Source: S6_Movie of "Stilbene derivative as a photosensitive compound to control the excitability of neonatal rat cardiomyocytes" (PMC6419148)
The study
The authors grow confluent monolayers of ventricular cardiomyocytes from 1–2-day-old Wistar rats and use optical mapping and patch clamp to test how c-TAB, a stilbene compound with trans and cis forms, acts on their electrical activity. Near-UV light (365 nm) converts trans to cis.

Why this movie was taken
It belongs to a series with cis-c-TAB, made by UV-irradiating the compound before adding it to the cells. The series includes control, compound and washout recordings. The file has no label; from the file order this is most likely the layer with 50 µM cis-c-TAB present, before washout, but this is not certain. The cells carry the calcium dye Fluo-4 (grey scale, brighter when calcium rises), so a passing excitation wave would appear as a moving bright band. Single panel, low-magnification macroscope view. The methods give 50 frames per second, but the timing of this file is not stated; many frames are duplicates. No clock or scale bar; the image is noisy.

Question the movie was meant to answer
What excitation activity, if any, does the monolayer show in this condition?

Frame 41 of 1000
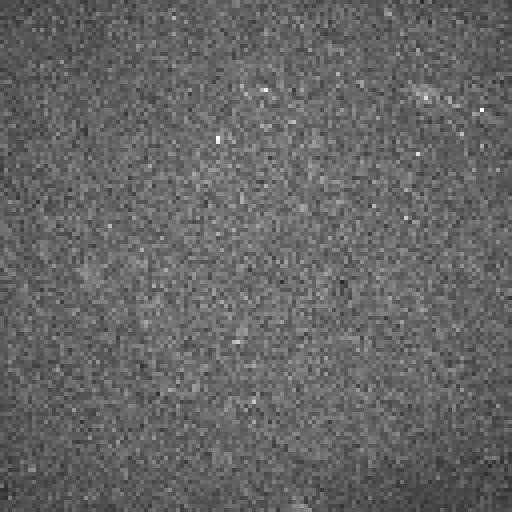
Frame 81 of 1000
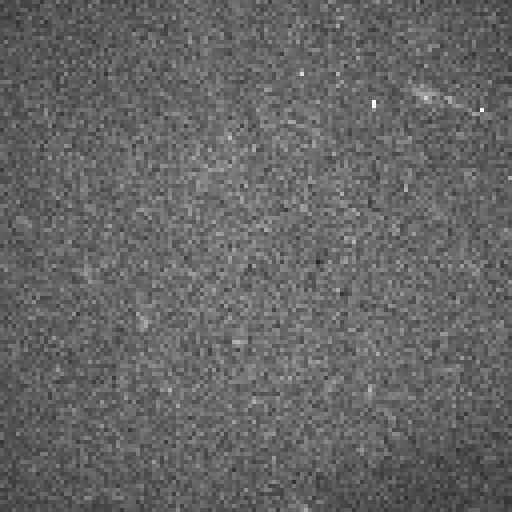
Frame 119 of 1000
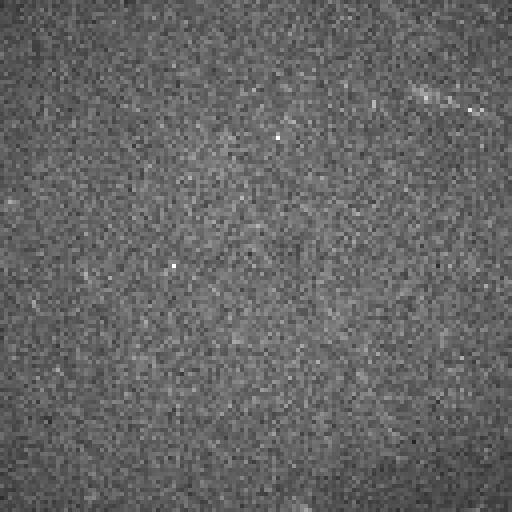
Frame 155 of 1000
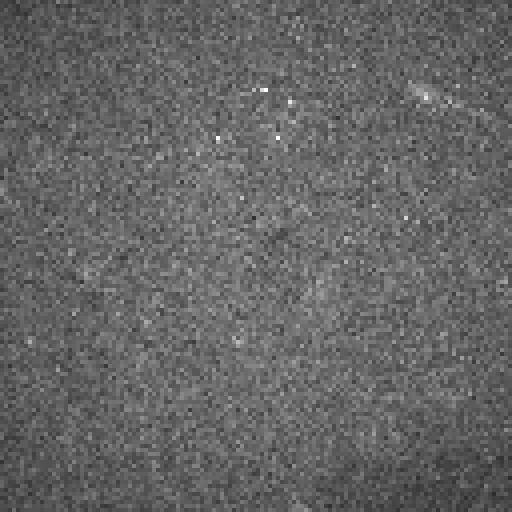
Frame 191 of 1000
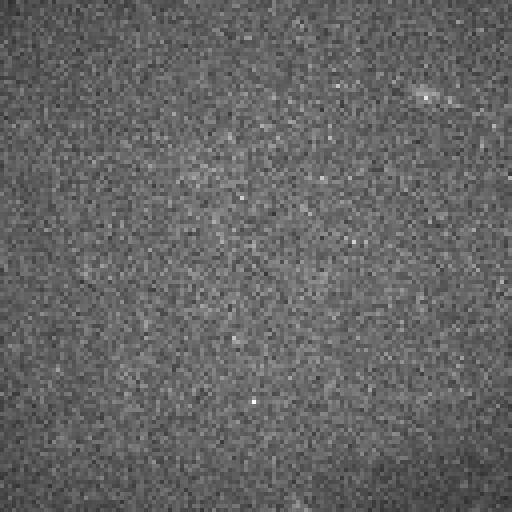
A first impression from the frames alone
Single cells keep their own clocks in a sheet that conducts no wave. The frames show the same tiny sites brightening again and again while the tissue between them stays dark. The left-of-centre site repeats at about 76 frames, the lower central site at about 126-130, and an upper central site at roughly 96-124. In established work, coupled neonatal myocytes share one rhythm and uncoupled ones do not. I infer that calcium cycling is intact in some cells while capture of their neighbours fails, through poor coupling, too little inward current, or store release without an action potential. It is unexpected if this really is pure cis-c-TAB and c-TAB behaves like azoTAB.

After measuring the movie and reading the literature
Lone heart cells keep pulsing without waves
When a compound stops the waves in a sheet of rat heart cells, scattered cell-sized spots keep making repeated calcium pulses at their own pace, and in the one dish that could be matched 6 of 24 such spots were already ignoring the wave before the compound was added.

No voltage record, coupling test or blocker exists for these cells, and no spot in this movie can be followed before or after drug, because S5, S6 and S7 do not align. The reason the spots are independent therefore stays open.

What is seen is clear. The sheet conducts no wave, yet 48 spots of one or two pixels pulse three or more times. The best repeat every 76, 129, 107 and 97 file frames, as the first reader said; many others are irregular. The pulses rise fast and fall slowly, as calcium transients do. Turning the movie upside down gives 35 repeating spots, but 31 are the troughs of the same oscillators. Pairs of spots are no more in step than when one record is played backwards: 11.3% against 11.1% of 496 pairs. The methods that find no wave here show it plainly in S5 and S7.

The supplement labels this movie 30 uM cis-c-TAB. The 50 uM movie, S9, shows the same with cleaner rhythms. So 2 of 2 cis-c-TAB movies opened show it; one trans movie does not, at low contrast.

The informative control is S8, the same field as S9 before drug. There 24 of 730 spots are not locked to the wave. Six of the 24 S9 spots are among them, where 0.23 would be expected by chance. All six have longer periods in S9, by 1.2 to 1.5 times. These cells were apart from the sheet before the drug came. I also expected that other cells, captured by the wave in control, would be set free. That failed: overlap with locked spots is 6 of 24, at chance. For 18 of 24 spots the history is not shown.

So the first reader is partly right. Calcium cycling survives in some cells while neighbours are not captured, but for at least six of 24 in the matched dish failed capture predates the drug. A drug contribution remains possible: washout S7 has 1 repeating spot where S6 has 13 and 11 in equal windows, and S5 has 3 and 4 twice-pulsing spots where S6 has 7 and 8. The slowing comes from one dish and could reflect time or temperature.

The paper reports wave suppression and shows a black map in Figure 4B; I found nothing on local pulses. Independent rhythms of uncoupled myocytes are known, including desynchronised spikes in a treated monolayer (PMC3338611). This is a real, unreported detail and a new case of a known kind. Its use is as a caution: suppressed waves do not mean that every cell is silent.

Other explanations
1. Camera defects or noise (about 3%): single-pixel footprint is for it; asymmetric transients, only 4 of 35 inverted sites away from real ones, and S9's sites not being active at the same coordinates in S6 are against. Two S9 coordinates, (87,85) and (77,101), do stand out in S5 as well (amp 168 and 69), where waves pass.
2. Drug creates or recruits the oscillators by calcium overload, uncoupling or release from capture (about 15% as the main cause; not excluded for the 18 of 24 S9 sites without shown autonomy): S6 has more repeating sites than S7 or S5 in equal windows. Against it as the sole cause: 6 of 24 already autonomous in S8. S8's waves leave little quiet time, so its autonomous count is a minimum.
3. Damaged, calcium-loaded or loosely attached cells (about 10%): would also ignore the wave; not separable here.
4. Hidden weak wave linking sites (about 2%): pair test equals its null, block traces flat. Slow drift and a dark moving object at upper right are present.
5. Incomplete dose: S6 is 30 uM by the supplement; but S9 at 50 uM shows the same.

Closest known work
Nearest, opened by passages: PMC3338611. Fluo-4 in neonatal rat ventricular myocytes: confluent cells oscillate together, non-contacting cells out of step, and 2 uM 2-APB turned a monolayer's coordinated oscillations into desynchronised spikes. Same: own calcium clocks when cells are not coupled. Differs: gap-junction or IP3-receptor drugs, confocal scale. What is left as new: under cis-c-TAB the spots persist without waves, and 6 of 24 in one dish were already ignoring the wave in control and all 6 had longer periods with drug.
PMC4807758, opened by passages: azoTAB trans form suppresses spontaneous activity and propagation; no surviving single-cell activity in the passages returned.
Not opened, abstract only: PMC4452796 and PMC7058634. Work on heptanol plus isoproterenol is from memory and was not found by search; a lead only.

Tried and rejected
'Captured cells released by the drug': overlap of S9 sites with locked S8 sites is at chance (6 of 24, 7.5 expected); withdrawn. Overlap of all S9 and all S8 sites (15 of 24) is weak evidence, since chance shifts gave a mean of 9 and up to 15; replaced by the unlocked-site test. S5 giving no site with >=3 pulses in short windows is not a contrast by itself, since S6 gives only 0 and 2 there at threshold 60; replaced by >=2 pulses, 7 and 8 against 3 and 4. Total event counts not used as rates, because inverted movies also give many. Derivative-based onsets overcounted; discarded. Hot pixels, duplicate frames and hidden waves tested and not supported. S6 block spectra had modest broad peaks at 109-253 frames, not a shared clock. A folder other13, apparently S4, was present without my opening it and used only for a contrast figure.

